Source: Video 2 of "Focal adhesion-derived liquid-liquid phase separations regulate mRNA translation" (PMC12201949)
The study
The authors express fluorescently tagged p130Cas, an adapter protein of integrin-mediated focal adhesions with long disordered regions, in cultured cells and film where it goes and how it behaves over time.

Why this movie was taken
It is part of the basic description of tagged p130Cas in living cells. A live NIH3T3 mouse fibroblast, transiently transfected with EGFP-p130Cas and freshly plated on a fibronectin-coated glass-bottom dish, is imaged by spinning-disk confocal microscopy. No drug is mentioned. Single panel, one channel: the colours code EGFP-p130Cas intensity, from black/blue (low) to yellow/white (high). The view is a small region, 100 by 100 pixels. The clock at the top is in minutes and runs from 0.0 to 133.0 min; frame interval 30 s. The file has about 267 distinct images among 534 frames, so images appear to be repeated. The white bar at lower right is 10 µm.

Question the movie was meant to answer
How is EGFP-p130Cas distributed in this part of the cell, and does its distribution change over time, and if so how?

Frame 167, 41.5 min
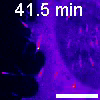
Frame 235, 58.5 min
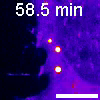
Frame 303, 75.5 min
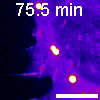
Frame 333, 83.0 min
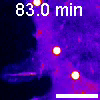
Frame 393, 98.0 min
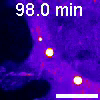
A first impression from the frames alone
Repeated contact without merging, then abrupt fusion into one sphere. Frames: the bodies touch at about 55 min, part, touch at about 62-67 min, part again, stay joined from 72.5 min as a dumbbell to 76.0 min, and are one sphere at 76.5 min. The sphere's size is close to that expected from the summed volumes. Established: simple liquid drops in stable contact coalesce, and rounding speed reflects surface tension over viscosity. Inference: the slow step is not relaxation but removing a barrier, such as a surface coat, an intervening cytoskeletal or membrane layer, or a gap in depth. Fast rounding after long failed contact argues against a gel-like interior.

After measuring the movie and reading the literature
Droplets cross repeatedly, then fuse within thirty seconds
In one filmed pair, two droplets of a cell-adhesion protein came together and parted three times in the image before fusing within about half a minute; in one of those three the droplets probably passed at different depths, so a barrier to merging is not shown.

What would settle this, an unsaturated z-stack during contact, does not exist for this movie. What follows concerns one pair in one cell.

Two EGFP-p130Cas droplets, each a little over 1 um across, wander in the cytoplasm between the cell edge and the nucleus and end as one. The first reader saw repeated touching without merging, then sudden fusion, and inferred a barrier.

The sequence is there. Three approaches end in separation (55.0; 62-67; 69.5-72.5 min, the last only as a narrow gap). The pair is then joined without a gap from 73.0 to 76.0 and is a single body at 76.5 min. The outline goes from 11.4 by 6.1 pixels to 7.6 by 6.7 in one 30 s step, and 7.0 by 6.7 in the next. The fused area agrees with the summed volumes, but saturation makes that a consistency check only.

'Contact' is the weak word. The image shows an unbroken white bridge whenever centres come within about 5.6 pixels. At 62-67 min, 5 of 11 images show a gap instead. At 66.0 and 66.5 min the centres are only 4.0 and 3.8 pixels apart, inside the 5.46 pixels at which the discs should touch, yet within about a minute they are cleanly separate. One was probably above the other, by roughly 0.6-0.9 um. That holds for 1 of 3 failed approaches. It would fail if glare enlarged each radius by about 0.8 pixel, or if the drops fused and split again. The overlay fit cannot itself tell overlap from merging, since it fits the fused body equally well. The other two approaches are at about touching distance, and real contact is possible there. Until 72.5 min the droplets' steps were uncorrelated, so they were not stuck.

Only the last three minutes could be a real delay. There the two move together more (r 0.70 and 0.89, seven steps) and the waist widens from 2-3 to about 4 pixels. The bodies also look larger then. Barrier, early neck and depth overlap cannot be separated.

Video 4, sampled every 2 min, shows two touch-and-part events and one dumbbell that becomes compact; it is too coarse to test a delay.

The paper uses this movie as its example of coalescence, and Figure 1C plots this pair, with the dip, joined stage and single peak. It does not mention the failed approaches in the passages read. Slow coalescence in crowded cytoplasm, and actin as a barrier, are discussed elsewhere. Seen: one fusion, complete in 30-60 s. Untested: its cause of delay, if there was one.

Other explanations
1. Real contact held back by a coat, film, cytoskeletal or membrane layer for about 3 min or longer, then rupture (about 20%). For: the 73.0-76.0 joined run, more correlated motion, and near-tangent spacing in 2 of 3 failed approaches. Against: one failed approach overlaps in projection; no sticking before 72.5 min; spacing at 75.0-76.0 (4.28-4.81 px) is again below tangency. Untested: no barrier marker.
2. A neck opened at about 74.5-75.0 min and completed by 76.5 (about 12%): a slow start to fusion. For: waist rises from 2.1-3.1 px (73.0-74.5) to 3.9-4.1 px (75.0-76.0), wider than overlap templates of the same length (about 2.1 px at length 9.5). Against: both bodies are also wider then (5.3 px, templates 4.3), so size or focus may explain it; length stays 9.3-9.8 px until collapse.
3. Real partial fusion at 66-67 min followed by splitting (about 5%). The pixels do not exclude it, and the source text says these structures show fission. Against: re-splitting of micron drops within about a minute without visible stretching.
4. Gel-like, arrested fusion (about 3%). Against: near-spherical within 30 s; FRAP half-time 9.4 s at 6 h in the paper, not measured on this pair.
Display saturation contributes to every reading: spacing up to 5.6 px looks continuous.

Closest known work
Nearest, opened: PMC12201949 itself, same pair and same fusion (Figure 1C). Left over: timing of three failed approaches and the overlap at 66 min, in one pair. 
PMC8791637, Case et al. 2022 (passages opened): p130Cas and FAK phase separation; its discussion cites actin as a physical barrier to condensate fusion in other systems (Feric 2016). Same protein and barrier idea; no timed cytoplasmic droplet pair seen in the passages. 
PMC10541124, synDrops (passages opened): coalescence hindered by crowding and confinement, helped by actomyosin. Same principle of slow encounter; synthetic condensates, and not a contact-to-fusion delay. 
PMC11788481 (passages opened): simulated condensates that resist merging, with mention of surfactant proteins; theory. 
PMC8613291 (abstract only): chromatin retards nucleolar coalescence. PMC10978804 (abstract only): P-body and stress-granule docking.

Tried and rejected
A two-disc fit with free radius and amplitude gave degenerate radii because of saturation, so saturated-area tangency and overlays of real isolated droplets were used. Quality of overlay fit as proof of no merging was rejected: the fused body fits as well. Waist width as proof of a neck at 75-76 min was rejected: the bodies were larger than the templates. Fused area as proof of volume conservation or of no bloom was rejected: bloom, focus and growth enter. Searching Videos 1 and 3 for more pairs by bright blobs found none usable.

